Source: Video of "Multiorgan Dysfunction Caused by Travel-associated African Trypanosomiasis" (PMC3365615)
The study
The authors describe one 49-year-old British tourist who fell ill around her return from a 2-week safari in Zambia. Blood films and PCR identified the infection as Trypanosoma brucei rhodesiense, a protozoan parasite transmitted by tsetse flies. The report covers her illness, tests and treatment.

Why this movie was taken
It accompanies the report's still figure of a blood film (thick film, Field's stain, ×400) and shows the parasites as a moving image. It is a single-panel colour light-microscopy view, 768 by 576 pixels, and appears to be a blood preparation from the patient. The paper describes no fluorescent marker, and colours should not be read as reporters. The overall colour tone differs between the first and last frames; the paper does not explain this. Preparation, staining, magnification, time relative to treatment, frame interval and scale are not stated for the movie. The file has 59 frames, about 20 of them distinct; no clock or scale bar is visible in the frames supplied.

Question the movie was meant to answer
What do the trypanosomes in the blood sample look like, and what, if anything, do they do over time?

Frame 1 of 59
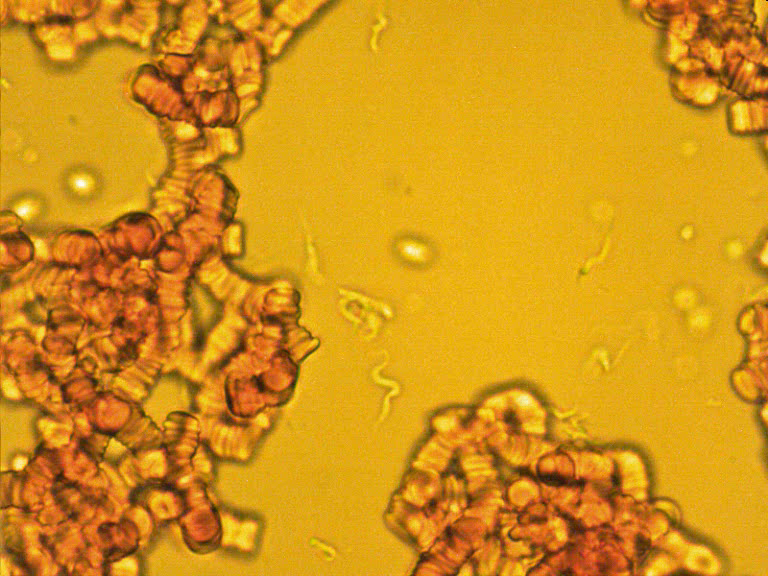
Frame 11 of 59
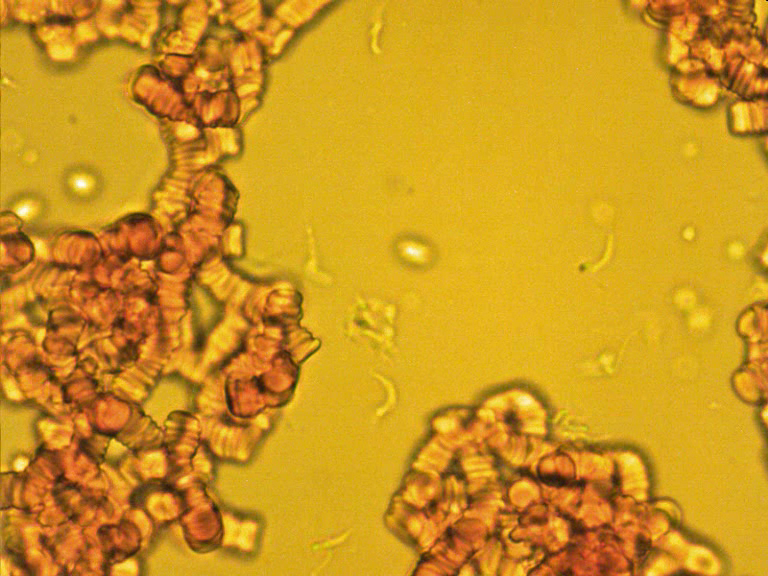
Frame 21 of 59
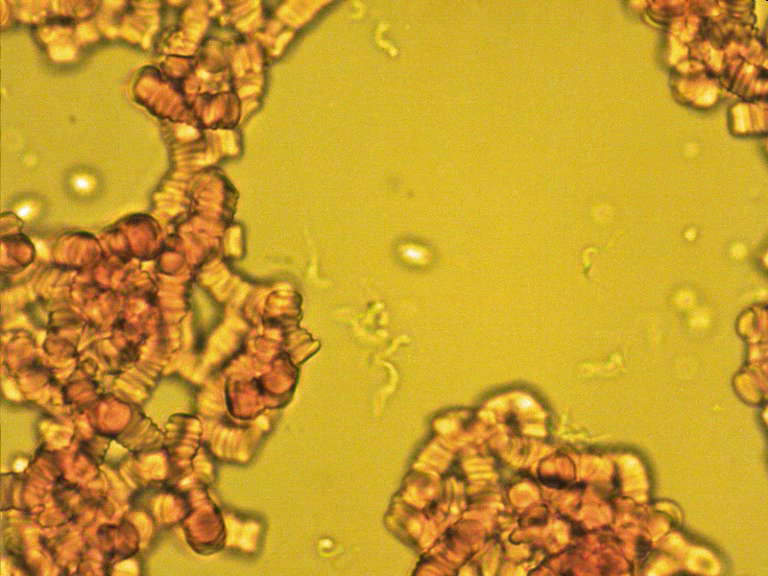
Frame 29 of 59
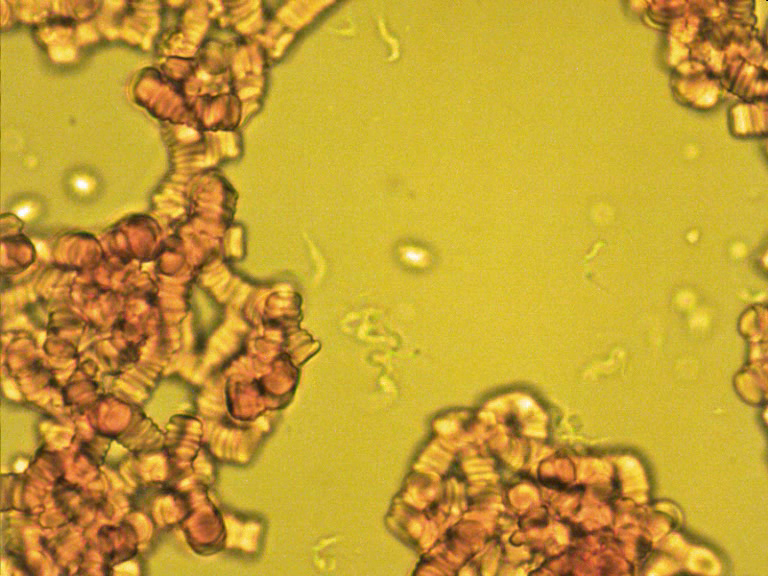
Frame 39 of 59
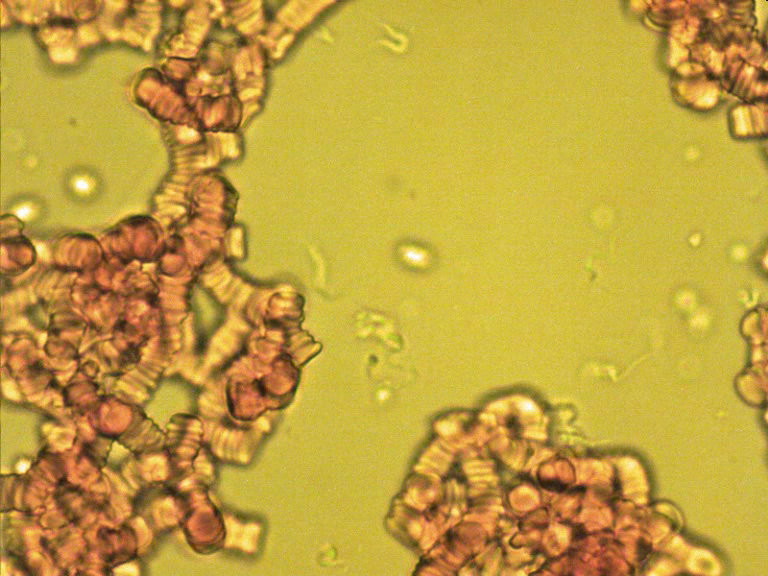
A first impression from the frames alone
A group of live trypanosomes rearranges throughout but neither disperses nor clearly releases a swimmer. The frames show a compact knot (around 11-15), wider loops (29-30), a tight knot (39-40), a long column (44-47) and an open spread of loops (59), all at one site. Several beating bodies would be expected to pull apart unless something links them. From established knowledge, antibody against the surface coat can agglutinate trypanosomes, and incomplete division can leave cells joined. My inference is a flexible or intermittent link, since the group loosens and tightens. In a patient sample this could report an antibody response to the dominant coat variant, but entanglement or shared attachment to the glass or debris is not excluded.

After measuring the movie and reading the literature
A writhing knot of sleeping-sickness parasites in blood
In one very short clip of a patient's blood, a knot of wriggling trypanosomes stays together in all 17 distinct images, but five of six lone parasites followed also stay near their spot, so the clip cannot show that anything binds the knot.

What is untested comes first. No serum, washing, focus series, longer film or reliable count of members exists, so nothing here tests what holds the parasites together.

Sleeping-sickness parasites swim by bending their whole body, so several in one spot should drift apart unless held, tangled, or watched too briefly. The first reader saw a knot that rearranged without dispersing and suggested a flexible link, perhaps antibody.

The knot is real: one knot, in 17 of 17 distinct images. It deforms while red cells and a static body do not (-0.07 to 0.71 against 0.98-1.00), as lone parasites also do. The description needs correcting. In four images the knot and a worm below it are separate objects, in three they touch or overlap, and later they partly part again. The 'long column' includes that neighbour. Frame 59, the 'open spread', is damaged: part of a red-cell clump is a displaced copy of earlier pixels.

The key control is the lone parasites. Five of six also stay near their spot, moving at most 13-25 px. The sixth counts against that control: a thin body at the top travels about 42 px between frames 21 and 39 before it is lost. Travel is therefore possible in this clip, but staying is the common state. The journal's player still reads 00:01 and matches frame 34, so I infer only a few seconds. Published work treats staying within 25 um for two seconds or more as tumbling. Not dispersing here does not show a link.

An aggregate is still somewhat more likely than not. A second tangle lies at the red-cell edge, and the paper's stained figure shows many looped parasites in one tangle that its text never discusses. Four random cells would rarely fall so close (0.05-0.5% within 25 px), but three often could (up to 49% within 40 px), and the knot's area supports only two or three cell-equivalents.

The cause is undetermined. Reversible agglutination by antibody is known from laboratory work (PMC3116811, a check, which cites the 1998 study I could not open). Bridging by the plasma proteins that stack red cells, entanglement, and sticking to glass fit as well. Lone parasites in the same plasma are unclumped, which weakens the antibody reading without excluding it.

I judge this a pictured but unremarked case of a known kind. A longer film of washed parasites, with and without patient plasma, would separate these explanations.

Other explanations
Exclusive shares, judgement only.
1. Protein bridging, entanglement, or sticking to glass or debris: 32%. For: strong rouleaux in the same plasma; 5 of 6 lone bodies also stay put. Against: no debris core visible. Untested: no focus series or washing.
2. Neighbours overlapping by chance or tumbling that had no time to part: 30%. For: PMC4752354 counts staying within a 25 um circle for 2 s or more as tumbling, about 120 px at a rough 0.2 um/px from red-cell width (inference). Against: a second tangle and the stained tangle.
3. Antibody agglutination: 23%. For: reversible antibody clumping is stated in PMC3116811; 5 days of fever fits early IgM (inference). Against: at least five lone bodies in the same plasma are unclumped; no serology.
4. One dividing or division-blocked group: 12%. For: area of only 2-3 cell-equivalents. Against: the stained tangle shows many bodies.
5. Codec artefact making the knot persist: 3%. The knot is present in 16 of 16 undamaged images; frame 59 alone is shown to be damaged.

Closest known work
Nearest opened: PMC3116811 (passages). It states that trypanosomes can reverse antibody-mediated agglutination, and a bivalent anti-VSG construct aggregated parasites in vitro. Same: clumps of bloodstream trypanosomes that can come apart. Differs: defined laboratory antibody; here patient blood, cause unknown. Left as new: only the live view of one such knot in a patient's blood.
Not opened: O'Beirne, Lowry and Voorheis 1998, known here by title in the reference lists of checks (IgM and IgG anti-VSG initiate aggregation-disaggregation without damage); a check did not return it. It is probably the closest result.
PMC5125712 (passages): cites it; about antibody clearance. PMC4752354 (passages): tumbling and swimming modes, explains low net movement. PMC4870996 (passages): flagellar fusion joining cells, weakly relevant. PMC4697842 (passages): lectin agglutination depends on coat variant. PMC5961482 (passages): traveller case with live wet-film video; the passage returned does not mention clumping. PMC2730280, PMC6759355: no match for clumping terms. PMC6394898: diagnostic agglutination test only.

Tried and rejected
Radius of gyration of the whole box (48.9-55.1 px) was flat but included a red-cell corner and the bright static body, so it is not used. First bottom-cell track (2 px, area 1939-2292) had mistaken the background for the cell; redone in a check. The first top-cell centroid was contaminated at frames 21-29 by the passing body; redone in a check. Right-cell area falls to 54 px, so its centroid is rough. Members could not be followed between images or counted exactly. Frame 59 is not used as spreading. Searches for clumped trypanosomes in patient blood found no direct description; titles and abstracts only, so absence is weak.

